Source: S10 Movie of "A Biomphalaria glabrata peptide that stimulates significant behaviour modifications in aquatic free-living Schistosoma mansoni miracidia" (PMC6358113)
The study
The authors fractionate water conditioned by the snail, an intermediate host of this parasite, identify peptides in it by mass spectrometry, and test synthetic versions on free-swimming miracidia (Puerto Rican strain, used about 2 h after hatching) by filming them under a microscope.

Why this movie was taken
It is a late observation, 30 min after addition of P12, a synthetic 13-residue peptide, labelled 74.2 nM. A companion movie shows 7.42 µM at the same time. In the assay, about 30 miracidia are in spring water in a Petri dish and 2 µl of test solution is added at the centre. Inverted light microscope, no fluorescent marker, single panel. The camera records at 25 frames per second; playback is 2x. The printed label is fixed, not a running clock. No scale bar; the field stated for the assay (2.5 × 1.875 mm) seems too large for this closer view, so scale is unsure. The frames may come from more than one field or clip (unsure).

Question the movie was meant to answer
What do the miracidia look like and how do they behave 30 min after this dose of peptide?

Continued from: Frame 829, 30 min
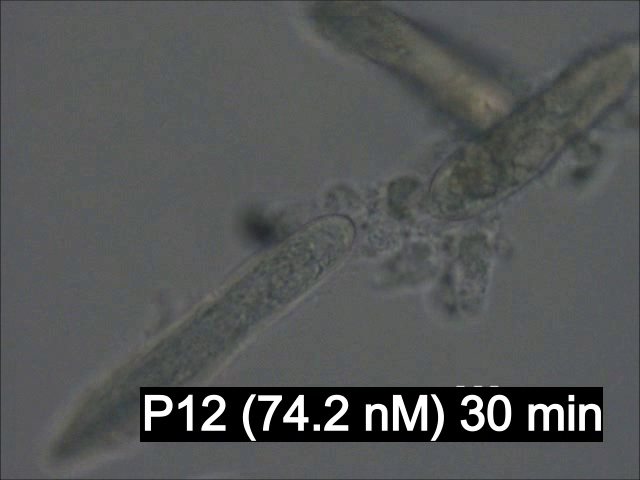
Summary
A miracidium swims with cilia on its epidermal plates and changes shape with circular and longitudinal muscles acting on its fluid-filled body. All events fall about 30 min after P12; the fixed label gives no running clock, so only their order is known. Early on, two larvae joined near their tails by granular, sticky-looking material moved slowly as a pair, about one body length past stationary debris, then turned and stopped. The neighbour's front carried a clear collar of cilia. In the middle of the movie, the first larva contracted strongly nine times, to about half its length with a bulging front, and usually re-extended at a new angle, more slowly than it had contracted. The join stretched or pushed without clearly breaking. A third, apparently untethered larva then came in rear first, bent, crept, contracted and redirected itself, while the neighbour withdrew and restored its papilla and twice contracted reversibly into a ball. Near the end, the first larva and neighbour contracted almost together but recovered separately. Longitudinal shortening and circular squeezing probably drove these cycles. No larva swam freely, and granular bodies resembling shed plates were present throughout, but shedding was never seen.

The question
Partly answered. At this dose, the larvae are intact, mostly elongated and muscularly active. After the early slow tow they stay in place, contracting, bending and probing rather than swimming. Cilia remain on at least the front of all three larvae or along their flanks, so full transformation to sporocysts is not shown. In culture, larvae stop swimming before releasing their plates (PMC3040701), so these could be at an early stage of that change. The companion movie at the higher dose shows one larva that is short and rounded, with a ciliary fringe, a mobile papilla and similar rounded bodies at its tail; one larva cannot establish a dose effect. Later work finds that snail signals change swimming only when presented as gradients (PMC12704881), and after 30 min the peptide has probably spread. Three larvae, without an untreated control or an earlier view at this magnification, cannot show that P12 caused this state or how common it is.

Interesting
1. The first larva and neighbour stay joined by extensible, granular material. This could be secretion mixed with shed plates, holding larvae together. I am fairly confident of the link but not its composition. Lectin or gland-product staining, plus counts of joined larvae with P12, scrambled peptide and water, would test it.

2. The first larva and the neighbour each show cilia in front and a smooth rear outline, with rounded bodies gathered at the tail. Plates may be lost from the rear first. Confidence is low to moderate, because focus varies along the body, although the pattern repeats in two larvae. Tubulin staining or scanning electron microscopy at successive times would map the cilia.

3. Larvae contract and re-emerge at new angles without a host. This could be a penetration-like motor programme, or merely struggling against the tether. I am confident of the movement but unsure of its meaning, although the third larva's redirection argues against tethering alone. Automated tracking of length and angle in single larvae, across doses and controls, would separate these.

